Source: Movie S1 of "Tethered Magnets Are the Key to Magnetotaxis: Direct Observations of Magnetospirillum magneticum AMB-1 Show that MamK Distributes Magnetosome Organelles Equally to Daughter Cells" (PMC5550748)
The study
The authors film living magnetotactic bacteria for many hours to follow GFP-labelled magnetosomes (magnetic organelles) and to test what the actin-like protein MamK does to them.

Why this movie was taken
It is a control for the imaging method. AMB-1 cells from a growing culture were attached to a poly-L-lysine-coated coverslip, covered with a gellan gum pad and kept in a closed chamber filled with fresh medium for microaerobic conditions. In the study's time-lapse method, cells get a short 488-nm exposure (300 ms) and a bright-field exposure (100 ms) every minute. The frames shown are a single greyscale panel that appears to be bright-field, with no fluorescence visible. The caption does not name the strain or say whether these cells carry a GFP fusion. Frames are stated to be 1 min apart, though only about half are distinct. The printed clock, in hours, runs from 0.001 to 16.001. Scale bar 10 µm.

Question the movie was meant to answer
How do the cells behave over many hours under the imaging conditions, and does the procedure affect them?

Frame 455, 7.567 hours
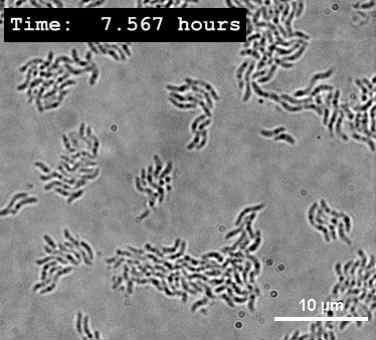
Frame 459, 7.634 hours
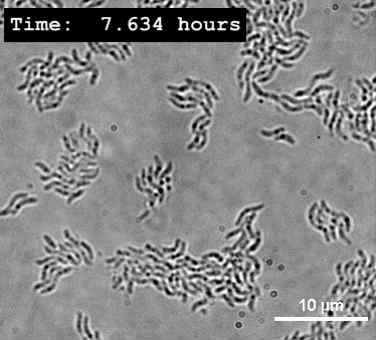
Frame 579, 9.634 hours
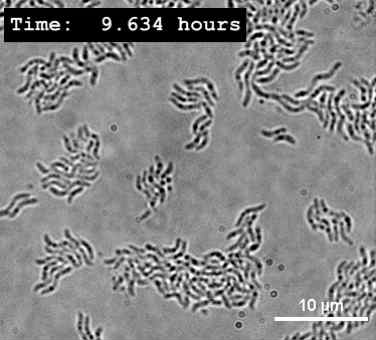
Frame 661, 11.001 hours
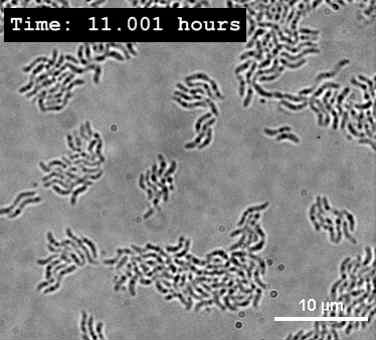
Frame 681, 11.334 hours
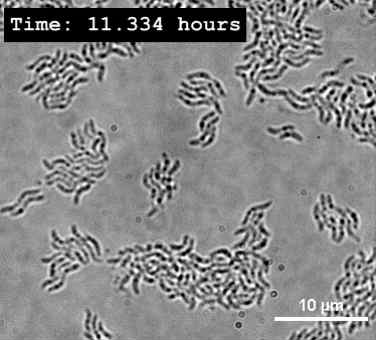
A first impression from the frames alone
The isolated lineage elongates at nearly the same relative rate in both halves of the movie. From the notes' lengths: summed length goes from about 3.7 to 5.2 µm by 7.634 hours and to about 7.3 µm by 15.4 hours. Each half is a gain of about 1.4-fold, giving a doubling time near 15-16 hours in each. Inference: this lineage grows slowly but shows no progressive slowing as light dose and time accumulate. The slow rate would then be set early (medium, oxygen, adhesion, or an immediate light effect) rather than by cumulative damage. This speaks to the control more directly than colony footprints, which tilting distorts. It is one lineage with errors of perhaps 0.2 µm per cell.

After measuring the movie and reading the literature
One isolated magnetic bacterium grows slowly but steadily
In the imaging-control movie, one isolated bacterium and its two daughters together lengthened about 1.4-fold in each half of 16 hours, with no overall slowdown in length, although growth was uneven within the cell cycle and other cells in the movies did not all behave alike.

The test that would settle the cause, unexposed or dose-varied cells in the same chamber, does not exist here, and it is not stated that this movie received 488-nm light. What follows concerns one lineage only.

The first reader said an isolated Magnetospirillum cell and its daughters lengthen equally in both halves of a 16-hour control movie, without progressive slowing. The observation holds for this lineage (1 of 1 traced). Summed length rose from 3.53 to 4.91 µm by 7.6 h and to 6.80 µm by 15.4 h, about 1.39-fold each time, at three thresholds. By fitted slope the second half is 4-13% lower. Doubling takes about 16 h overall.

Growth is not uniform. The mother elongates at 0.042 doublings per hour, then about 0.11, then pauses before separation at about 6.2 h. The daughters restart at 0.04 and rise to about 0.085. The halves therefore average different cycle phases. Early mother and newborn daughters grow alike, but the mother's age is unknown. Cut at division, the average falls from 0.071 to about 0.058 per hour, with the second cycle unfinished. Projected area also gains less later, with a focus-like dip at 12-14 h. Some acceleration is probably geometric, since the cell changes its bend at 4.5-5.3 h.

Generality is not shown. None of six colony footprints gives a clean two-half test: two slow, three are spoiled, and the largest is steady with one mask and slower with another. In mutant movie S4, one of two isolated cells elongated with an 18 h doubling time and sped up before dividing; the other did not grow for 24 h. In S2 none of three cells could be traced; by eye none had separated by 14 h.

The interpretation is partly supported: no clear cumulative decline in this lineage's length. That the slow rate was set early by medium, oxygen, adhesion or light is untested; a constant cost per exposure would look the same.

The paper gives 6-10 h doubling under imaging against about 6 h in batch and concludes no effect. Fig. 2 and Fig. S1 hold no length trace; Table S1 was unavailable. This lineage's 16 h, and daughters unseparated after 9.8 h, are a modest caveat. Slower growth on pads, light-dose effects and faster late-cycle elongation are known elsewhere. What remains is one dense trace: sound, ordinary and of low novelty.

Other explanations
(1) Choice of cut: the 7.6 h cut falls 1.4 h after division and mixes slow and fast phases. Partly true; cutting at division gives a drop from 0.071 to about 0.058/h, but the second cycle is incomplete. A real mild decline hidden this way: about 25%. (2) Geometry: a helical cell rolling or flattening changes projected length. The 4.5-5.3 h jump comes with a changing bend, and later upper-daughter steps near 13 and 14 h come with drift and apparent focus change. Part of the late-cycle acceleration is probably geometric (about 50%). (3) A constant, non-cumulative light cost: fits everything seen, untested (about 25%). (4) Medium, oxygen, pad or adhesion: plausible contributor (about 55%, may act together with 3), untested. (5) Segmentation bias in length: three thresholds agree; under 10%.

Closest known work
Nearest opened: PMC5550748 (source): same claim of tolerated imaging; differs in giving 6-10 h population doubling and no test over time. Left as new: only a dense length trace of 1 lineage at about 16 h. PMC7193368 (opened, passages): B. subtilis on pads doubles in 180 min under bright field against 93 min in aerated culture and arrests under 445-nm laser; same idea that pads alone slow growth; different organism, wavelength, outcome. PMC7718758 (opened, passages): yeast growth loss set by cumulative light dose with a no-effect threshold; same readout; whether this lineage is below such a threshold is untested. PMC11996336 (opened, only the abstract was available): E. coli and C. crescentus elongation rates rise through the cell cycle; resembles the slow-then-fast pattern. PMC9512821 (opened, passages): AMB-1 HILO time-lapse on gellan pads; no single-cell elongation rate in those passages. PMC5059902 (not opened): MSR-1 magnetosome segregation.

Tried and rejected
First segmentation started at wrong coordinates and stopped with an error. Simple thresholding lost the constricted daughters after 11.6 h; its lower second-half rates (0.052/h length, 0.037/h area) are reported but cover only the early part of the second cycle. A first path tracer ran into specks and across sisters and was replaced; its overlay at frame 961 is still wrong. Dark area, which shows less gain later, was set aside because it follows focus or tilt, but that is my judgement and it is reported. Three automatic attempts on S2 failed and their numbers are not used. Colony footprints disagree between two masks and are spoiled by merging and drift. Other isolated S1 groups were viewed, not traced, because they cross or leave the field edge.

